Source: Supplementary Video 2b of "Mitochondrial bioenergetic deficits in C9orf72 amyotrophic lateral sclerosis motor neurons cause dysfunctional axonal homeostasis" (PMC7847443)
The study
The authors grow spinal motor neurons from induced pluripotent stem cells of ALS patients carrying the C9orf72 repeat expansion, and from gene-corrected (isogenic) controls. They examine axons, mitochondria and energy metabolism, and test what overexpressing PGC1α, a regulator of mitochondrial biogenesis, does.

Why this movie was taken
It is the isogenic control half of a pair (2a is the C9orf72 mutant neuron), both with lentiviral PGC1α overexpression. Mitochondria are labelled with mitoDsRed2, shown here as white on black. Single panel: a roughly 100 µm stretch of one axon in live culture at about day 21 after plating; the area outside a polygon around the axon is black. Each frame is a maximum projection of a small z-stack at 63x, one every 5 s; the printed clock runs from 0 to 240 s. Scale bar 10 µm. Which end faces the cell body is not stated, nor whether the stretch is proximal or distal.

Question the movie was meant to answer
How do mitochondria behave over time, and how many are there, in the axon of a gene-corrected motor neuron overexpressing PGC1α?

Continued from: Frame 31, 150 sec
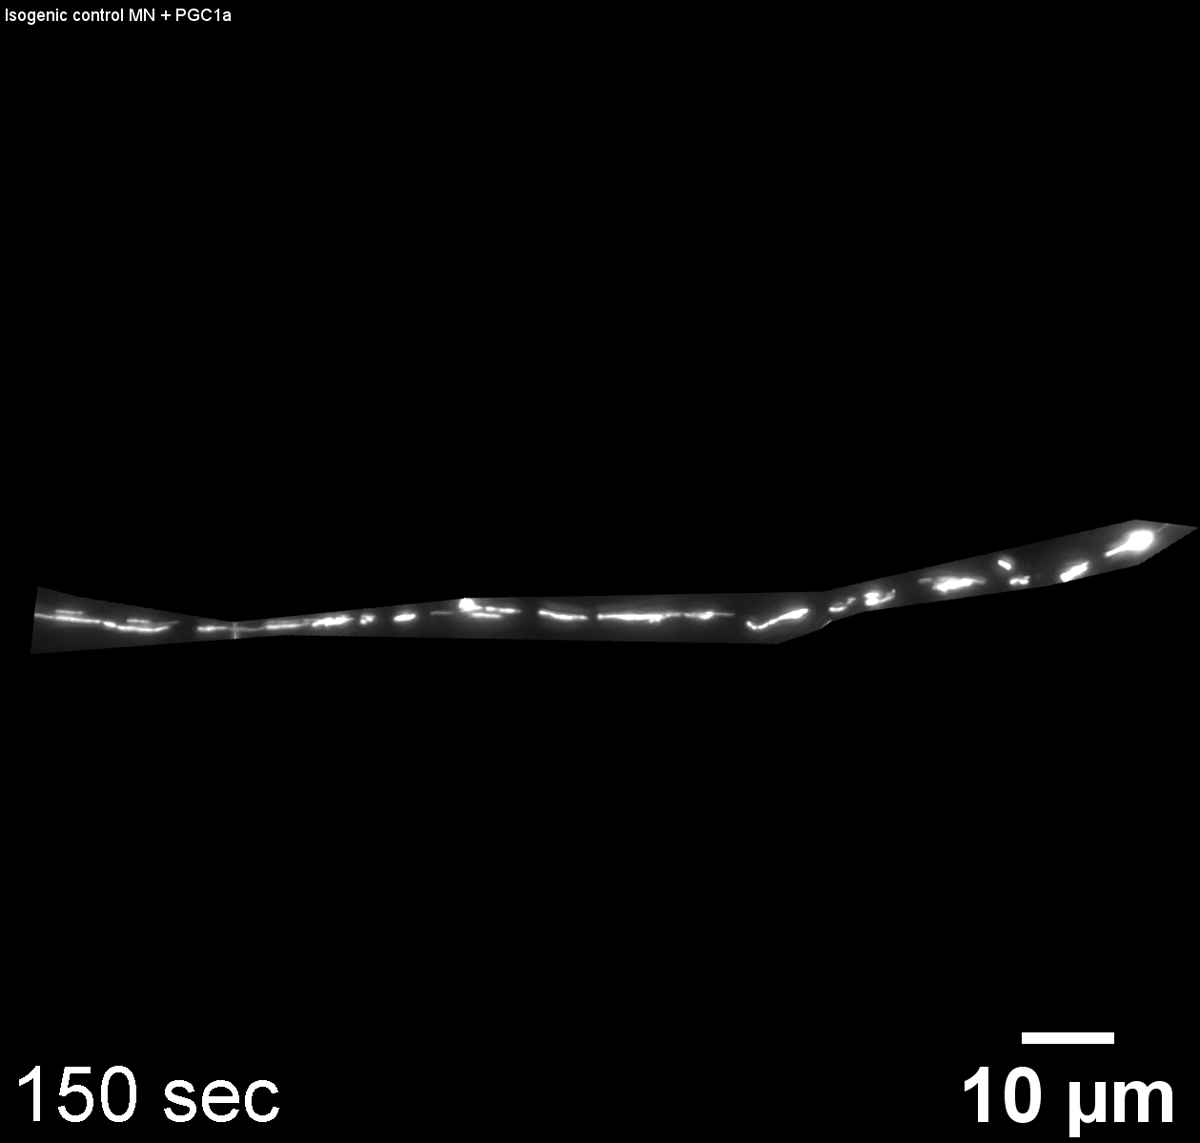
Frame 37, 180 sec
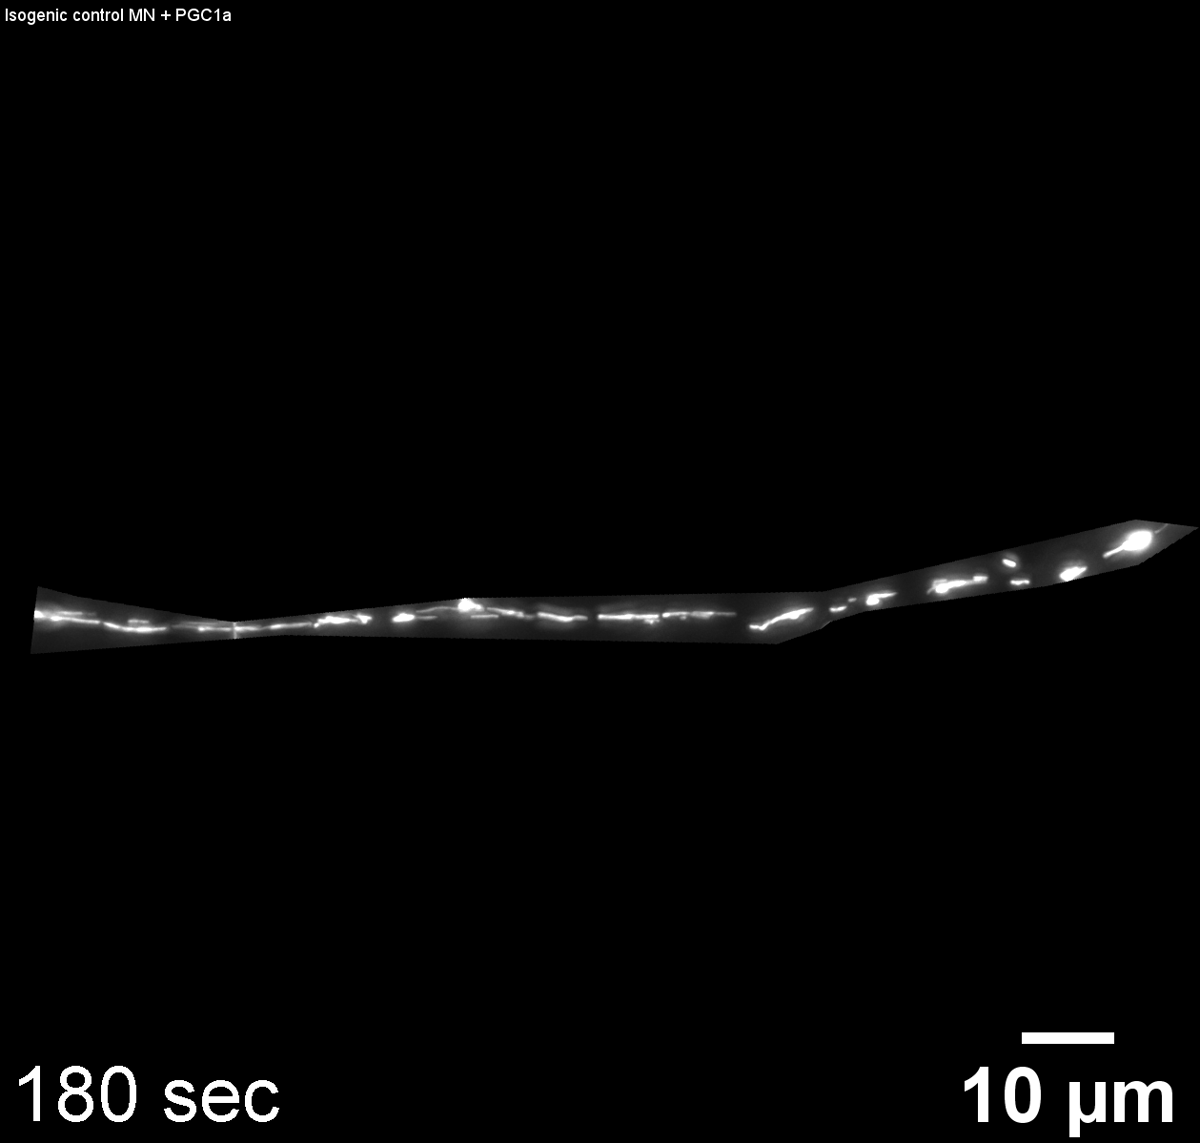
The axon keeps delivering thin mitochondria toward the long chain, now mostly in its second half, with runs broken by pauses. Faint filaments occupy the gap beyond the parallel pair's thick body from 150 to about 170 s and are gone by 175 s. Two lie there at 155 s, so at least one probably stopped for many seconds, but which one is unclear. Another mitochondrion probably follows: thin material links the central rod to its neighbour at 155 s and the neighbour to the pair by 165–170 s, then a filament reaches from the thick body to the next small body at 180 s. If it is one organelle, it averaged roughly 0.6 µm/s.

Farther along, a slim mitochondrion just outside the chain at 175 s lies alongside its inner segment and gap by 180 s, about 8 µm on. That fits a motor run within this crowded stretch. At the same moment the chain's outermost tip brightens abruptly, probably because a mitochondrion enters from beyond the imaged stretch.

At the far end, the largest and compact bodies hold position and no clear traveller crosses their gap, so traffic there is intermittent. The central rod is separate from its neighbour again, which favours overlap over fusion.

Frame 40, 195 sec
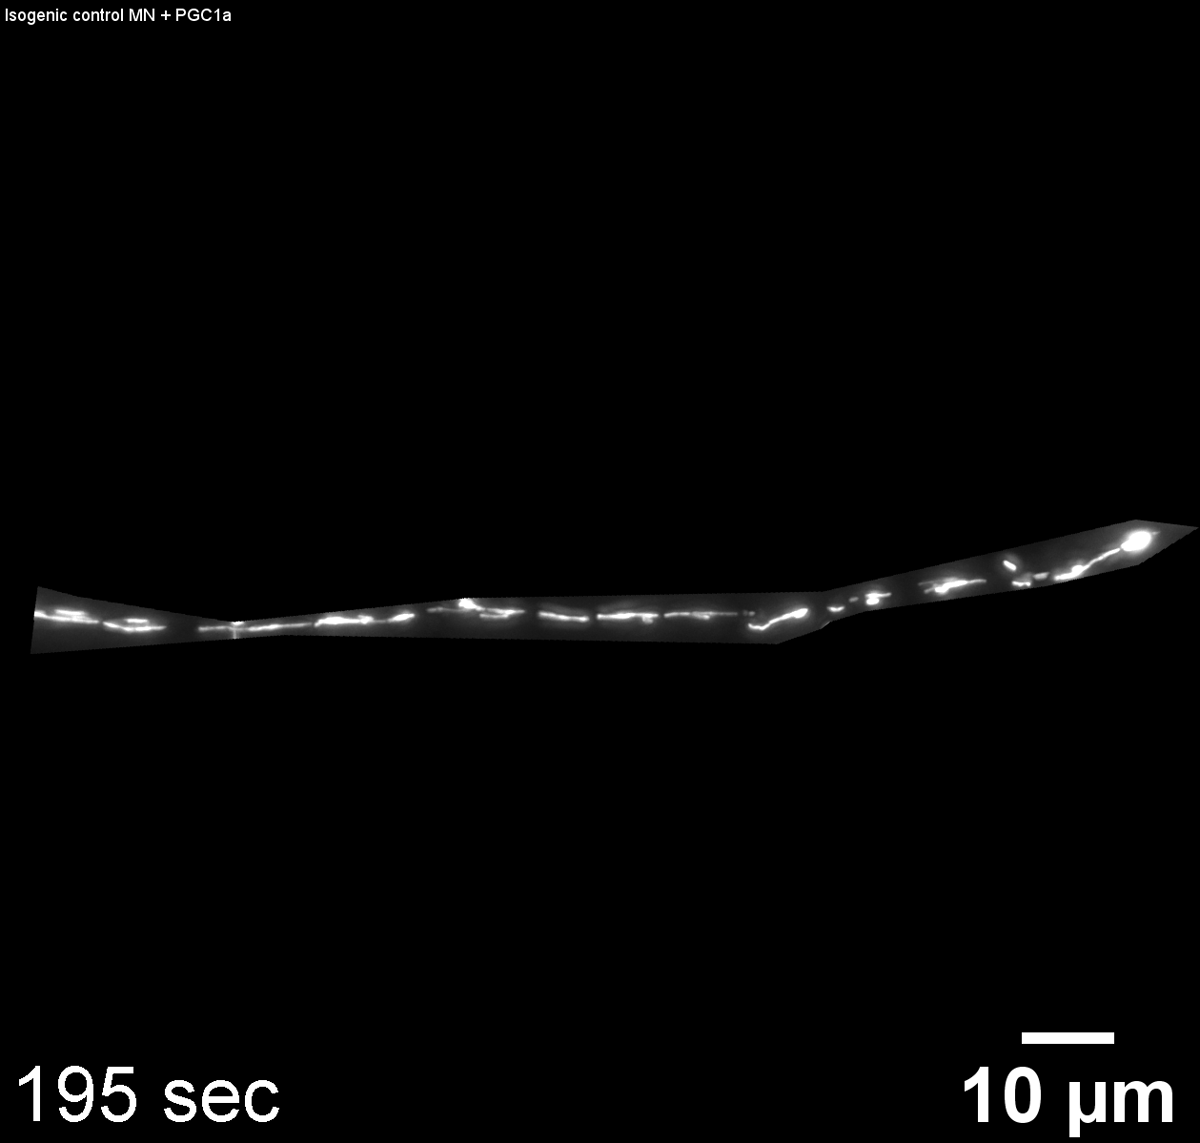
The axon now carries a mitochondrion against the prevailing traffic, in a clear reverse run. After the chain's outermost tip brightened at 180 s, the middle of the chain is thick at 185 s; a compact, bright mitochondrion then stands alone in the chain's empty gap at 190 s and a similar one lies just beyond the inner segment at 195 s. The steps are about 5–6 µm each, so one organelle probably runs at 1.1 µm/s toward the largest body. The slim mitochondrion going the other way at 180 s is lost in this overlap.

Elsewhere the usual direction holds. The filament beyond the parallel pair has mostly cleared its gap by 185 s, thin material then links the next small body to the adjacent cluster, and a fresh filament follows at 195 s. At the bend, a faint pair of dots passes the thick body and hook between 185 and 195 s, about 8 µm, while the residents stay put.

At the far end, a knob on the long rod vanishes by 190 s as a third profile appears at the pair, and a fragment lies beyond the pair at 195 s. This may be a second reverse run, at about 0.7 µm/s. The largest body's tail now reaches the compact body, so release from that side is not excluded.

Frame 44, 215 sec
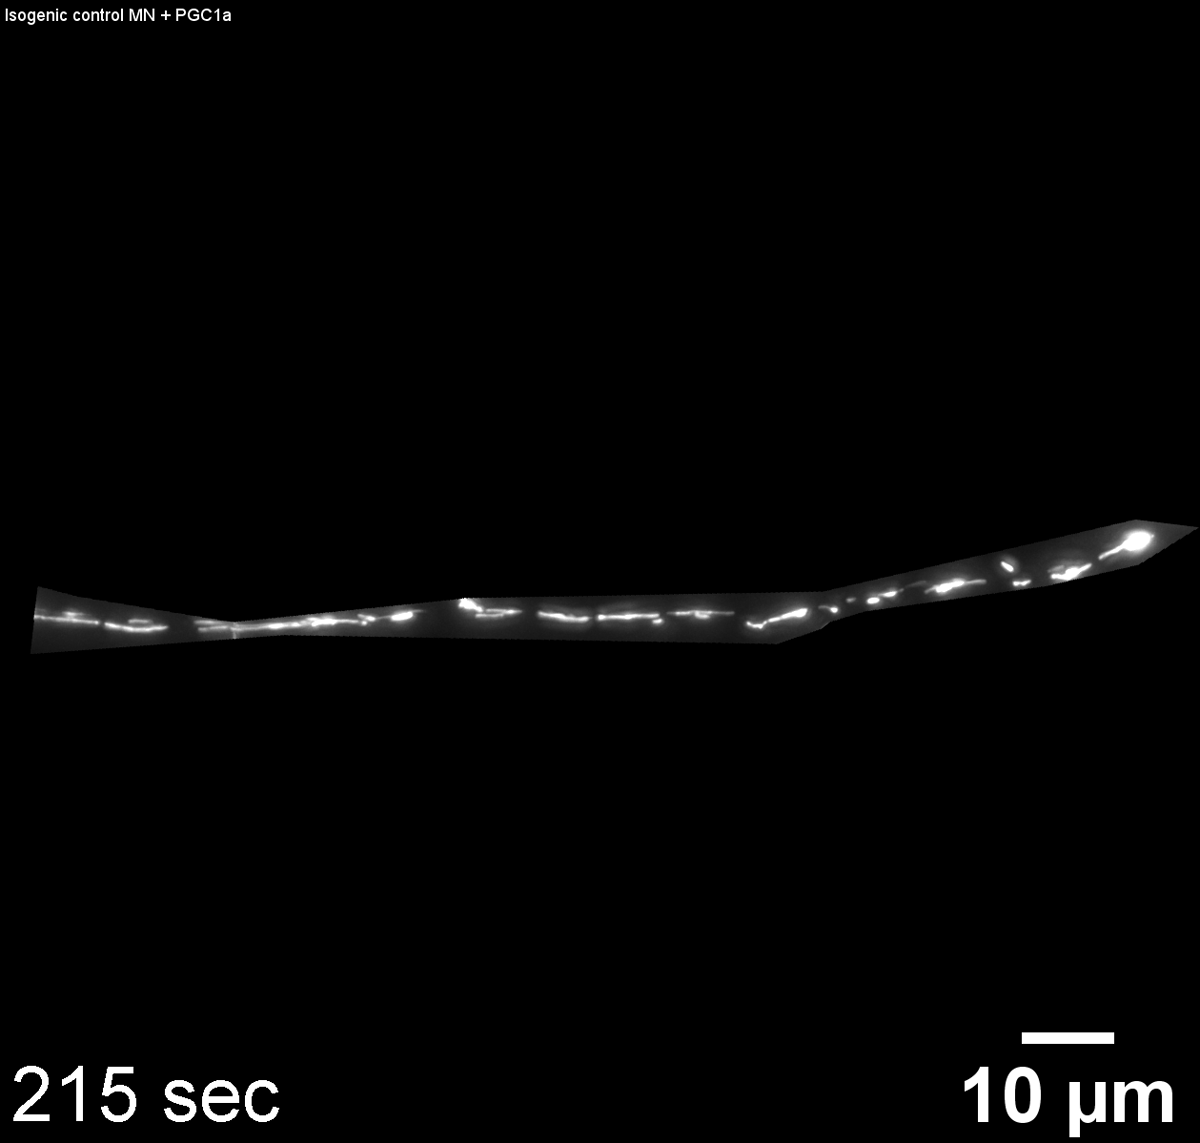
The axon's traffic near the long chain runs both ways. The bright reverse traveller reaches the strand outside the chain by 200 s, another 5–6 µm on, and then stops there, drifting back slightly by 210 s. A second may be following it: the chain's outermost body is thick at 205 s, its neighbour at 210 s, and at 215 s a thin strand lies beside the inner segment. Equal steps of about 7–8 µm fit one organelle at about 1.5 µm/s toward the largest body, although a strand coming the other way could also explain the last step.

The thin mitochondrion behind the small body instead keeps the usual direction. It creeps about 2 µm from 195 to 205 s, then merges with that body's profile at 210 s. At only about 0.2 µm/s, it probably pauses often or has a weakly engaged motor.

At the far end, the largest body's tail has separated from the compact body again by 200–205 s. The fragment beyond the pair is gone, while the compact body keeps an extended tip on that side. That agrees with arrival from the pair, though it does not prove it. Most thick residents stay put.

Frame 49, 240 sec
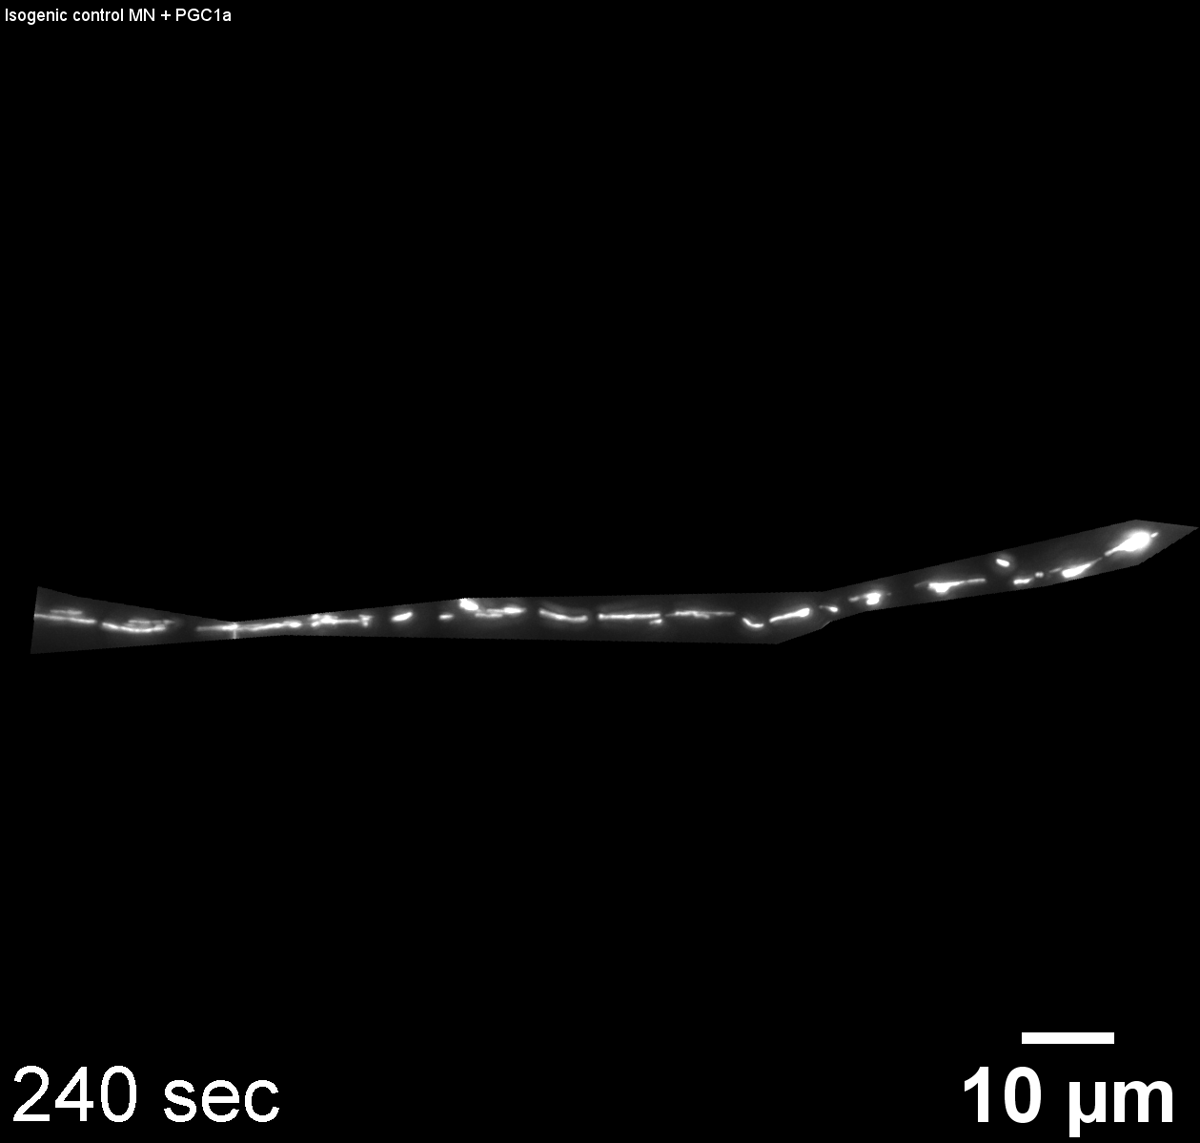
The axon ends the recording as it began, with a stable resident pool and thin mitochondria moving past it. A bright, slim one lies between the parallel pair and the small body at 225 s and has left that gap by 230 s, when the near end of the adjacent cluster is thick. By 235 s that end thins as the cluster's inner part thickens. A single organelle would have gone about 15 µm in 10 s, in the usual direction. A short mitochondrion occupies the gap again at 240 s.

At the long chain, the thin strand beside the inner segment is gone by 220 s while the next stretch toward the largest body thickens, about 5 µm on. That supports a second reverse run. At the far end, a small fragment creeps about 1 µm from the compact body toward the pair between 225 and 240 s. The hook and thick body, joined for well over a minute, are apart again by 225 s: either close contact ended or a fused pair divided.

Roughly twenty mitochondria or clusters remain. Traffic is biased one way through most of the stretch, but mixed at the chain. This control axon therefore looks well stocked and motile, but without axon orientation or a control lacking PGC1α, neither motor identity nor PGC1α's contribution can be judged.

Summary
The axon keeps a stationary mitochondrial reserve for local supply, while motors move a slender minority past it along microtubules. MitoDsRed2 shows matrix position and shape, not ATP output. At 0 s, roughly twenty mitochondria or clusters line about 128 µm of axon; the largest body, compact body and most thick residents hold their places to 240 s. From 15–30 s, thin mitochondria run mostly from the largest body toward the long chain. The clearest such transits cross the far end at 75–85 s, at about 1.7 µm/s, and pass the bend at 85–95 s and 130–140 s, at about 1 µm/s. Reverse runs are also visible, all best seen in the chain: a thin strand at 80–85 s, a bright compact mitochondrion at 185–200 s, at about 1.1 µm/s, and probably another at 205–220 s. Runs alternate with pauses and slow creep. Residents joined and parted, mostly briefly, which favours overlap or contact; one pair at the bend stayed joined for well over a minute before separating. Identities between 5 s frames are inferred.

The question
The movie answers partly. The gene-corrected, PGC1α-overexpressing axon is densely stocked: about twenty mitochondria or clusters at both 0 and 240 s, one per 6 µm or so. That is a minimum, because saturated and overlapping bodies hide members. The label bleaches by about a fifth, so late thinning of bright bodies is partly fading. Most mitochondria are stationary; a motile minority shows fast, interrupted transport, strongly one-way from the bend to the mid-axon gap and two-way at the chain. A precise motile fraction cannot be given. By the same brightness threshold, companion recordings, one axon each, show about 12–18 bodies over some 138 µm in the isogenic control without PGC1α and 24–28 over about 127 µm in the mutant with PGC1α. Brightness and scaling differ between them, so one axon of each cannot show what the repeat or PGC1α does, and without orientation the motor stays unidentified.

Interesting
First, traffic is biased one way through the middle of the axon but meets opposing runs near the chain. The prevailing direction could be net outward supply or net return for turnover; I am fairly confident of the bias and of at least two reverse runs, not of their meaning. Microfluidic chambers, which fix axon orientation, with faster imaging and kymographs would tell.

Second, thin mitochondria repeatedly emerge from beside the largest body (55–85, 140–145 s). It could be a staging site that releases or buds them, or merely hide passing ones; filaments also show on its outer side (10, 60, 75 s), so I favour hidden passage, with low confidence. Photoactivating matrix GFP in that body would show whether its contents leave.

Third, the chain holds side-by-side mitochondria from about 65 s to the end, which travellers repeatedly overlap and leave. Neighbouring microtubules or shared tethers might dock them in parallel. The arrangement is fairly clear, although loops of one organelle are possible; the cause is a guess. Super-resolution or correlative electron microscopy would resolve the membranes and microtubules, and syntaphilin knockdown would test anchoring.

